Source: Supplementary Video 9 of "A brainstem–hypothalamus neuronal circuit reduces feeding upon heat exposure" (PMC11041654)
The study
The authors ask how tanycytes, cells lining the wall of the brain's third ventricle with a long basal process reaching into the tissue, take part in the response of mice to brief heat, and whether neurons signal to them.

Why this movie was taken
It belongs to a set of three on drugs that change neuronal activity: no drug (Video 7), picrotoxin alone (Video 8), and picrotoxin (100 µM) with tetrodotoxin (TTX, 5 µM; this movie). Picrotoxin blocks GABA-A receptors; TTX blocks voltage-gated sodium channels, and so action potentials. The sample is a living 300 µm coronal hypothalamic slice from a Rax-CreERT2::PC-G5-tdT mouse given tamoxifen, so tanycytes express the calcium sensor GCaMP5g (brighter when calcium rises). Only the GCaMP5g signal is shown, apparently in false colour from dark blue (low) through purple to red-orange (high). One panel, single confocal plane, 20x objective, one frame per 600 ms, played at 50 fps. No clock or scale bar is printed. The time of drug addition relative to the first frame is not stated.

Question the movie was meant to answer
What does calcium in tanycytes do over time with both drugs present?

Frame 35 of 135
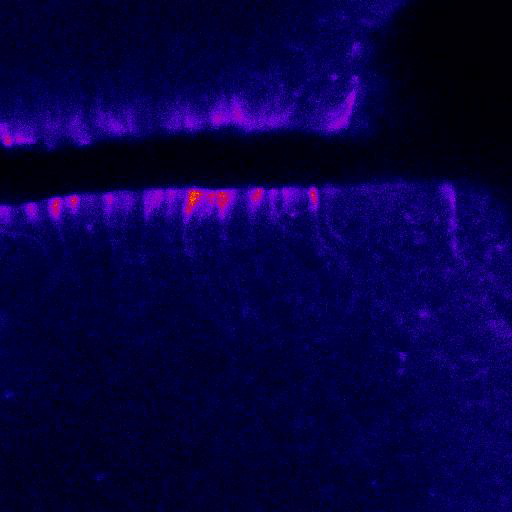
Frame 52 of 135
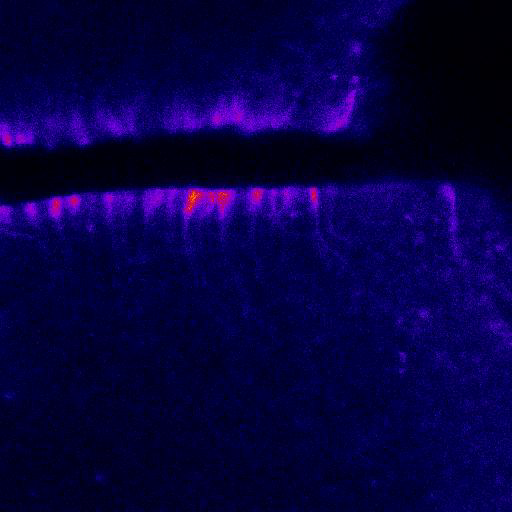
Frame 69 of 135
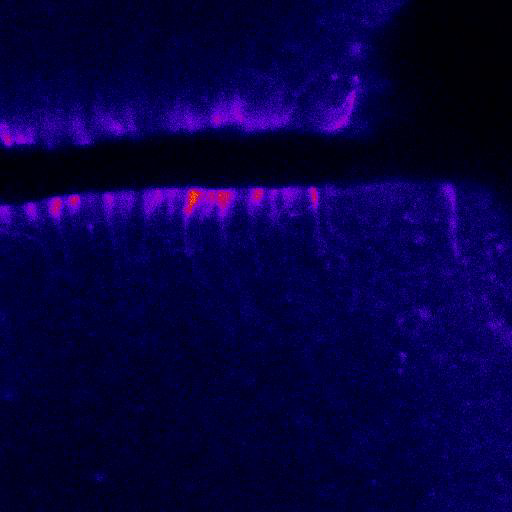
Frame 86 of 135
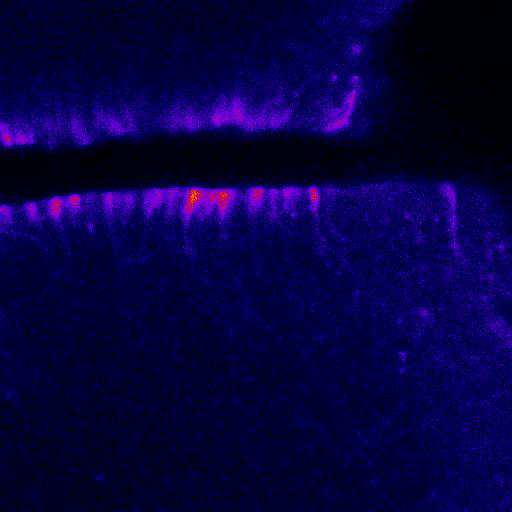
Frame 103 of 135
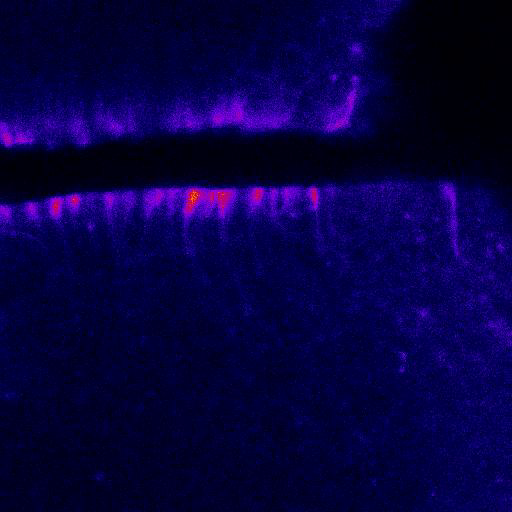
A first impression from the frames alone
One tanycyte tip makes repeated, roughly one-second calcium flashes that stay out of its own cell body and process. Seen: the tip about doubles at frame 50, as the contact sheet also shows, while the process below stays unchanged. The notes record smaller repeats at frames 58 and 79. Known: tanycyte responses described elsewhere are mostly slower, store-based rises that fill the cell. Inference: a fixed calcium source sits under the membrane facing cerebrospinal fluid. If TTX is present, the source works without neuronal spikes. The declining amplitude over three events could be local depletion or chance.

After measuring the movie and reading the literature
Brief calcium flashes at one cell's tip
In one mouse brain slice, the cavity-facing end of one lining cell flashed with calcium three times while the rest of that cell stayed quiet, and similar brief flashes clustered near the cavity wall, but it is untested what causes them or whether they persist without nerve impulses.

What cannot be tested comes first. There is no tdTomato channel, no fast imaging and no verified drug state. Videos 7 ('before PTX and TTX') and 9 ('PTX + TTX') decode to 135 of 135 identical frames. Framing favours the PTX + TTX panel of Extended Data Fig. 7c, so TTX is probable, not shown, and this slice has no drug-free movie for comparison.

The observation itself is real in the one cell named. The ventricular end of the lone tanycyte reaches 1.80 of baseline at frame 50 (1.31 at frame 49), 1.34 at frame 58 and 1.20 at frame 79. Mid-cell and process stay at 0.95-1.03 around these events and the image does not shift. The spots are 8-10 px wide and share a centre within 0.6 px. Each lasts one or two frames, so one second is an upper bound rather than a measured duration. No separate soma is resolved, so 'stays out of its own cell body' is not established.

The lone cell has company. The movie holds 42 brightenings and no equal dimmings. Of 27 stronger events, 14 lie within 12 px of the lumen, the densest zone, but 8 lie beyond 50 px. Process silence was not measured in these other cells. In Video 8 (PTX, same slice) the same tip flashes three times and 61 of 176 events are within 12 px. There the spots are wider, 13-18 px, and frame 68 shows a mid-cell rise of 1.07. Other fields do not support a general rule: Video 10 has 0 of 36 events within 25 px, and Video 4 has 1 of 6 within 12 px.

Local calcium rises in the apical part of the cell are the likeliest reading. Their source is untested. If the footage does contain TTX, near-lumen density is about four times lower per frame than in PTX, without brightness matching; that argues for a large neuron-dependent part and against a wholly intrinsic source. A source under the CSF-facing membrane is beyond the resolution. The amplitude decline is a 1-in-6 order and is absent in Video 8.

The paper plots one brief residual spike in PTX + TTX and writes 'substantially reduced'; its video title says 'blocks'. It does not, in the passages read, say where in the cell spikes occur. The nearest opened work describes astrocyte microdomains; opened tanycyte papers describe evoked responses. What remains new is the apical place of brief events in a tanycyte, firmly measured in one cell of one slice: a new case of a known kind.

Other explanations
1. Neuronal or synaptic input, including release that survives TTX: 35% as the trigger. For: near-lumen density is higher in PTX (32.85 v 7.65). Against: the paper's evoked waves start in a filament, and here the process is silent in the one cell measured. Untested: receptor block.
2. Whole-cell wave mostly missed at 600 ms: 10%. For: undersampling; elongated frame 121; Video 8 frame 68 mid-cell 1.07. Against: spread at microns per second in PMC7322081 should show at frames 51 or 59; mid-cell is 0.95 and 1.00.
3. Cilium, bleb or debris crossing the plane: 7%. For: ventricular surface, no tdTomato. Against: same spot within 0.6 px for 3 events, same cell in another recording.
4. Movement or focus: under 2%. Zero shift, no negative events.
5. Compression or laser noise: under 1%; 42 v 0.
6. Slice damage or phototoxicity near the cut end: 10% as contributor, untested.
Percentages overlap: 1 and 6 are causes of a real local event, 2-5 are alternatives to it.

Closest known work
Nearest opened in kind: PMC8533159 (review, passages): spontaneous astrocyte microdomain events without synaptic activity, through mitochondrial release or TRPA1. Same: small, local. Differs: astrocytes, not tanycytes. Left as new: the apical place in a tanycyte, seen in 1 cell with the process measured.
PMC11041654 (opened): same data; plots brief spikes in ACSF, PTX and PTX + TTX, no subcellular map.
PMC7322081 (opened, passages): infrared-evoked local rise in a tanycyte soma region that then travels (about 2.4 um/s along the process). Differs: evoked, propagating.
PMC5363357 (opened, passages): tastant-evoked responses, some not spreading between cells. Differs: evoked, slower.
PMC5589884 (opened, passages): TRH and ATP responses in cell bodies and projections. Differs: evoked.
PMC8706707 (opened, passages): zebrafish radial glia, spontaneous local calcium activity without gap-junction coupling. Differs: other cell, no apical mapping seen.
PMC7721441 (abstract only): Drosophila astrocyte microdomains through TrpML.
No report of spontaneous tip-confined flashes in tanycytes was found in 10 title/abstract searches, restricted to open-access papers.

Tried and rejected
Unmasked event scan: dominated by near-black pixels (307 positive, 509 negative), so limited to baseline over 15. Frame 121 as a fourth tip event: weak, elongated, includes mid-cell. Matching the Fig. 7c spike to this tip failed. Apical pattern as a general tanycyte property: not supported by Video 10 (0 of 36 within 25 px). Video 5 as a repeat: 22 negative events, so not scored. First scan script gave no output. An unrequested 103-frame folder was not used. Pixel size is not known. Video 8 also gave 4 negative events, all at one site. Rates between videos and depth zones were not brightness matched.

